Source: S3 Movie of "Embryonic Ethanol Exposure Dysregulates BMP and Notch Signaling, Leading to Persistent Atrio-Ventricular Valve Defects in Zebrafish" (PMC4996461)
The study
The authors expose zebrafish embryos to ethanol from 3 to 24 hours post fertilization, return them to normal medium, and examine the heart, the atrio-ventricular valves and the signalling involved in forming them at later stages.

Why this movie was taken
It is one of three matching films (untreated control, 100 mM ethanol, 150 mM ethanol) made to view the developing valve region in living, beating hearts. This one is a Tg(fli1:EGFP) embryo from the 150 mM group at 3 days post fertilization. EGFP, shown in grey, labels endothelium and endocardium, the inner lining of the heart; heart muscle is not labelled. Single panel, selective plane illumination microscopy (SPIM), with the ventricle facing upward. Taken at 100 frames per second and shown at 16; many frames in the file are repeats. No clock or scale bar is visible in the frames supplied.

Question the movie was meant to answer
How do the two chambers and the canal between them change shape during the heartbeat, and are valve leaflets visible at that canal?

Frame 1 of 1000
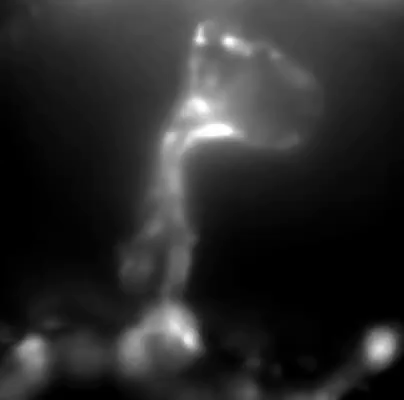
This is a two-chambered embryonic heart at 3 days: blood passes from the sinus venosus into the atrium, through the atrio-ventricular (AV) canal into the ventricle, then out to the arteries. Unlabelled muscle drives the beat, and fli1:EGFP shows the endocardium that it deforms. In normal zebrafish, crowded AV endocardial cells move into the matrix beneath them from about 48-50 hours, building a two-layered cushion that can split into a leaflet as early as 72 hours, first on the superior side (PMC8794269). The film tests whether this canal narrows, closes and carries leaflets after early exposure to 150 mM ethanol.

Here the ventricle is expanded, its thin endocardium enclosing a wide lumen, while the inflow side is a long, narrow tube running down toward the venous end. A filled ventricle and a narrow atrium would fit late ventricular filling, but one frame cannot separate a contracted atrium from one permanently stretched thin, as often happens in malformed hearts. The endocardium is brightest in two facing patches where the tube opens into the ventricle, probably the AV canal walls, where thicker or more crowded cells would concentrate EGFP. A narrow gap remains between them. Neither patch clearly extends a free flap into the lumen, so these look more like thickened walls than leaflets, though one optical plane could miss a leaflet.

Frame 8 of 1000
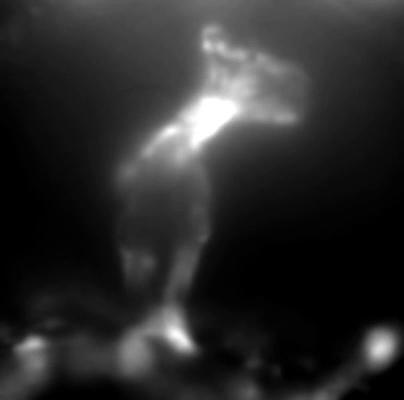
The heart has passed from atrial emptying to atrial filling and the start of ventricular systole. The atrium that was a narrow tube opens into a broad sac, so it was contracted earlier rather than permanently stretched thin. It starts widening while the ventricle is still full, which favours muscle relaxation and venous filling over backflow as the initial cause. The endocardial arch at the venous end narrows as the atrium opens, perhaps as the sinus venosus drains into it, though blood is unlabelled.

The two AV canal walls come together before the ventricle shrinks noticeably, and their EGFP merges into one mass, with no gap visible. Contraction of the canal muscle behind the conduction wave probably squeezes them together; the ventricle then draws in and its endocardium crowds. So the canal can narrow greatly by wall apposition, with no free leaflet swinging shut. Saturated signal could hide a slit or small leaflet, so a complete seal is unproven.

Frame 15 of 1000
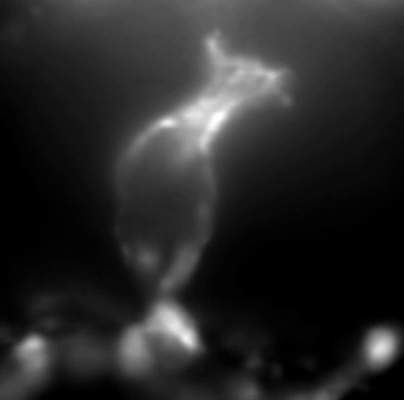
The ventricle carries systole toward its end while the atrium finishes filling and the AV canal already loosens. The ventricular endocardium folds into a small, crumpled web as the unlabelled muscle shortens around it, so its lumen has largely gone from this plane. Meanwhile the fused EGFP mass at the canal resolves into two walls with dimmer signal between them, and this starts while the ventricle is still shrinking. Canal muscle probably relaxes early, or the shortening ventricle pulls the walls apart. Either would weaken the barrier when ventricular pressure should oppose it and could allow backflow into the atrium, though unlabelled blood and a tilting canal leave this unproven.

A hazy tongue of endocardium dips from the canal into the atrium but has no sharp, swinging edge, so it could be out-of-plane wall rather than a leaflet. The atrium, rounder now, tapers at its venous end as the inflow arch broadens, perhaps the start of its next contraction.

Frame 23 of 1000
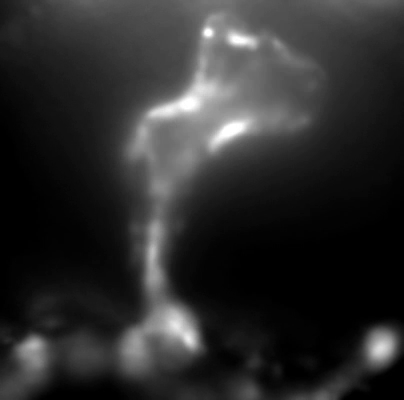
The heart moves from end-systole into atrial contraction and rapid ventricular filling. The atrial endocardium collapses first at the venous end, confirming that the earlier taper was the start of contraction, and the narrowing then travels toward the AV canal until only the canal-side pocket stays open. This order fits excitation from pacemaker cells near the sinus venosus, spreading slowly through atrial muscle.

The ventricle stays small while the atrium first narrows, then its crumpled endocardium unfolds abruptly around a wide lumen. Muscle relaxation and blood pushed from the atrium probably act together. The canal walls separate into two bright facing bands with a broad passage between them. The atrial tongue fades as they part, favouring out-of-plane wall over a leaflet, and neither band shows a flap trailing into the ventricle in this plane.

Canal loosening now looks closely timed to atrial contraction, so the earlier backflow suggestion is weaker, though not excluded. The inflow arch rounds out, perhaps from venous return or atrial reflux.

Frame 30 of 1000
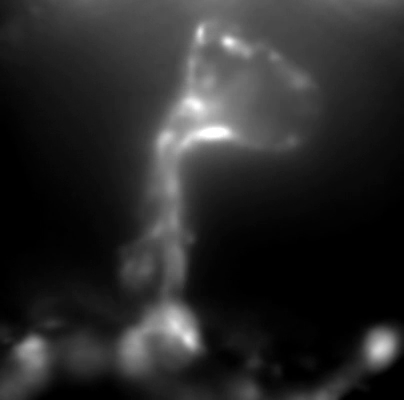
The heart completes atrial emptying and ventricular filling, returning to roughly the state that opened the film. The contraction reaches the canal-side pocket, whose endocardium collapses into a narrow tube, while the ventricular lining rounds out and bulges beside the canal, as expected if the last atrial blood is pushed forward.

The atrium is already relaxing at its venous end: the lining flares there and a hazy pouch opens beside the tube while the canal side is still narrowing. Relaxation therefore seems to follow the same venous-to-canal order as contraction, probably because the first muscle activated recovers first. The pouch may be refilling from the sinus venosus, but reflux cannot be excluded.

The AV canal walls draw together before the ventricle visibly contracts, most closely at the atrial end, leaving a small space between the bright patches. The tapered edge on one wall stays continuous with the atrial lining, so it looks like bending wall rather than a free leaflet.

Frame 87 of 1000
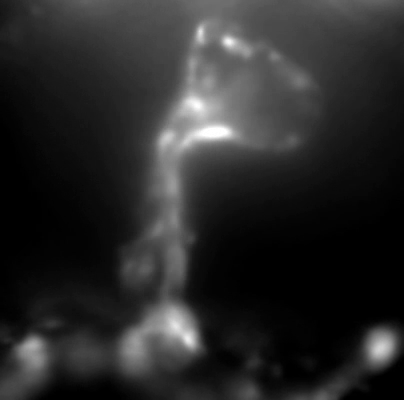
The heart runs through the same beat twice more, and the current frame finds the tissue in nearly the state of frame 30: ventricle full, atrium emptied to a tube with its venous-end pouch reopening, and AV canal walls drawn close. Each atrial contraction is still followed by one ventricular contraction, with beats about 29 frames apart, so conduction through the canal is regular here despite the earlier ethanol exposure.

The repeat makes wall-to-wall closure a consistent mechanism. The canal endocardium merges as the ventricle starts to contract and separates again while the ventricle is still crumpled. The inner-curve wall tilts as one bright bar and the opposite wall bends, but neither shows a free flap in this plane, which strengthens the reading of thickened walls without a visible leaflet.

The walls begin to part at about the time the venous inlet starts to narrow, and three or four frames before the ventricle is smallest. A brief window for backflow at the end of systole therefore remains plausible, though blood flow is unseen.

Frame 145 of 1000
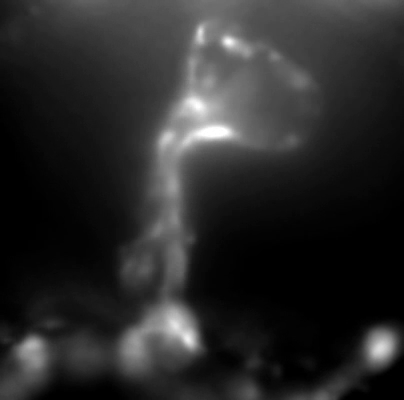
The heart is in the same state as at frame 87: a full ventricle, an emptied atrium whose venous-end pouch is reopening, and AV canal walls drawn close, with no lasting change in shape. Two more beats separate the frames, again about 29 frames each. No image recurs exactly, so these are separate beats of a steady rhythm, and regular conduction through the canal still holds.

The cycle also shows that the canal closes progressively. Its walls first approach at the atrial end. By early ventricular contraction the merged endocardium lies at the ventricular end, while the atrial side has opened into two separate walls. Contact therefore seems to roll toward the ventricle, probably as canal muscle contracts and relaxes in sequence, although canal tilt could contribute. In normal zebrafish, cellularized cushions already limit backflow before free leaflets form (PMC13025464), so closure of this kind need not require leaflets. Here the ventricular-end contact is lost only near the end of systole, so any backflow window is short, and no free leaflet appears in this plane.

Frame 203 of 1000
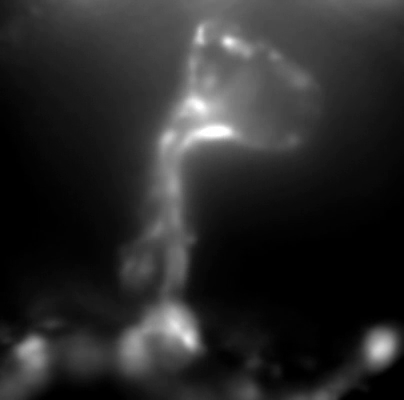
The heart shows no lasting change: the ventricle is again full, the atrium is emptied with its venous-end pouch reopening, and the AV canal walls are drawn close. Two more beats have passed since frame 145 at the same spacing, so the rhythm is steady.

The intervening beats suggest that ventricular filling depends heavily on the atrium. The ventricular endocardium stays crumpled while the atrium is broad, then unfolds within about four frames once atrial narrowing has spread from the venous end to the middle of the chamber. Atrial contraction probably supplies most of the filling, though ventricular relaxation could also draw blood in.

The canal walls deform differently. The inner-curve wall pivots by roughly 40 degrees as a compact bar, while the opposite wall spreads during filling, then kinks between two EGFP-rich spots as the passage narrows. Thicker or crowded endocardium could stiffen the inner wall, but wall tilt is an alternative. The kink remains within the lining, so it is not evidence of a free leaflet.

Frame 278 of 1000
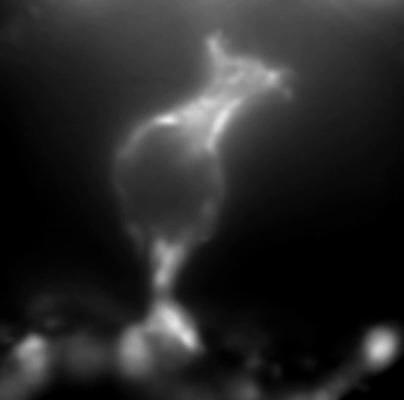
The heart shows no lasting change. More than two beats on, it has been caught at another phase of the same cycle, with the ventricle contracted and the atrium beginning its next beat.

The atrial endocardium has closed into a narrow neck at the venous end while the rest of the chamber is still a broad sac. Because the atrial muscle probably squeezes there first, the neck may limit reflux to the sinus venosus before the ventricle opens.

The AV canal walls have already parted, from the atrial side toward the ventricle, starting before this neck tightened and while the ventricular lining was still drawing in. The ventricle is near its smallest by the time the gap reaches the ventricular end, so any backflow would be confined to the last moments of systole and early relaxation. Hazy EGFP between the walls could be canal lining above or below the plane, so an open channel is not certain. Neither wall carries a visible free flap, even with the walls apart.

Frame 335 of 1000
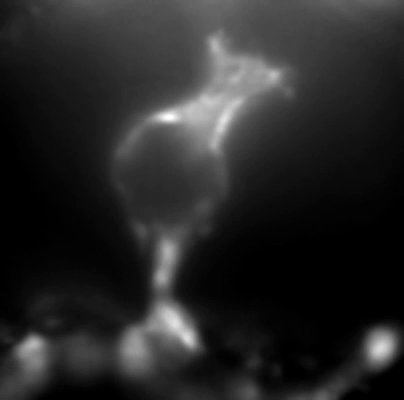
The heart shows no lasting change: two beats on, it has been caught at about the same point as at frame 278, with the ventricle contracted and the atrium starting to squeeze.

The atrium first appears to redistribute its volume rather than empty. As its venous neck lengthens and tightens, the endocardium nearer the AV canal bows outward, widening by about an eighth, and the ventricular lining stays crumpled. The advancing contraction probably pushes blood into canal-side muscle that has not yet contracted. The ventricle opens widely once the squeeze passes the middle of the atrium and the canal side begins to shrink, so this broad pocket may act as a brief reservoir.

Backflow could also swell the pocket, because the canal walls have already parted before the bulge peaks. The atrium's fastest widening, however, comes earlier, while the canal endocardium is merged, which favours venous filling as its main source. The separated walls still carry no visible free leaflet in this plane.

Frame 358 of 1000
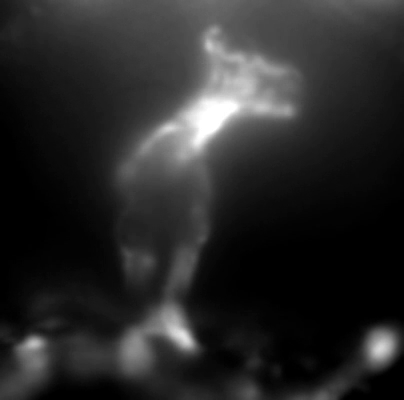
The heart has emptied its atrium, filled its ventricle and entered ventricular systole, with the atrium already broad again and the AV canal endocardium merged. The squeeze collapses the canal-side pocket just as the ventricular lining expands, supporting its role as a brief reservoir that empties forward.

The canal also works like a hinge. As the ventricle fills, the inner-curve wall swings until it forms part of the ventricular floor, sharply bending the route from the atrium. It swings back against the opposite wall before the ventricle shrinks much. Canal muscle contraction probably drives this return, perhaps helped by atrial re-expansion. The atrial-side walls then spread while contact persists nearer the ventricle, consistent with rolling closure.

A blunt, hazy tongue now projects from the inner wall into the atrium. It could be a short cushion of thickened endocardium, but it remains continuous with the pivoting wall and shows no independent flap motion. The ventricular roof draws toward its floor, yet its lumen persists, so ejection appears incomplete at this moment.

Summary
Unlabelled muscle drives this two-chambered heart, and the fli1:EGFP endocardium shows how it deforms. The whole film holds about 34 beats, each 29 frames long and varying by less than a frame. No image recurs exactly in the alternate frames compared, so they are separate beats. At 10 ms per frame this is 0.29 s, about 207 beats per minute. The control and 100 mM films have almost the same period (28.7 and 28.4 frames), so the pace of this heart looks unaltered.

In the first cycle, the emptied atrium (frame 1) refills as the atrio-ventricular (AV) canal walls come together (frame 8), before the ventricle shrinks much. The ventricular lining then crumples, and the canal loosens by frame 15. Atrial contraction spreads from the venous end toward the canal in about eight frames, and by frame 23 the ventricle is wide and the canal open. The atrium is a tube again by frame 30.

Later cycles show the same sequence (frames 87, 278, 358), with no lasting change in shape to the end of the film. Canal muscle probably squeezes the walls together, with contact rolling toward the ventricle.

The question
The movie answers the chamber question clearly in this plane and the leaflet question only partly. The atrium alternates between a broad sac (278, 358) and a narrow tube (1, 87), while the ventricle alternates between an open lumen (1, 23) and a crumpled web (278). The canal opens widely at 23, narrows at 87, and its walls merge at 358.

I see no free, swinging leaflet, even with the walls apart at 23 and 278. The blunt tongue at 358 could be a short cushion or tilted wall. The control film shows no unambiguous free leaflet in its plane either: its canal also closes by two thick walls meeting, so absence here cannot be blamed on ethanol. What does differ is layout. The control chambers lie side by side across a bent canal, whereas here the ventricle sits above a long atrium. Ethanol-exposed larvae in another study also had ventricles on top of the atria (PMC5750563), but this is one embryo per film and viewing angle may contribute. One plane, saturated signal and unlabelled blood leave small leaflets, complete sealing and backflow unresolved.

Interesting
1. The canal walls part at about frame 13 of the beat, three or four frames before the ventricle is smallest, and are plainly apart at 278. This could permit brief backflow. However, the control canal walls also become separable while its ventricle is still contracting, and reversing flow through the canal is normal before valves form (PMC2773122), so it is not evidence of an ethanol defect. I am confident of the separation in this plane, but not of backflow. Labelled red cells, imaged with the endocardium, would test it.

2. The inner-curve canal wall pivots by roughly 40 degrees as a compact, EGFP-rich bar, whereas the opposite wall spreads and kinks (23, 87). Thicker or crowded endocardium may stiffen it, or cushion development may be uneven. One wall also swings as a compact mass in the control, so unequal walls may be normal. The difference in motion is clear; its cause is a guess. Three-dimensional imaging with nuclear, membrane and Alcam labels would separate cell crowding from wall tilt.

3. Two bright endocardial patches flank a gap at the ventricle's far end (1, 23), and a narrow projection remains there when the chamber collapses (278). This may be the outflow junction, anchored by the outflow tract. But the gap closes as the ventricle contracts, the reverse of an outlet opening for ejection, unless the projection hides a lumen. My confidence is low. Following labelled blood through it, with a smooth-muscle marker such as elnb for the bulbus, would identify it.

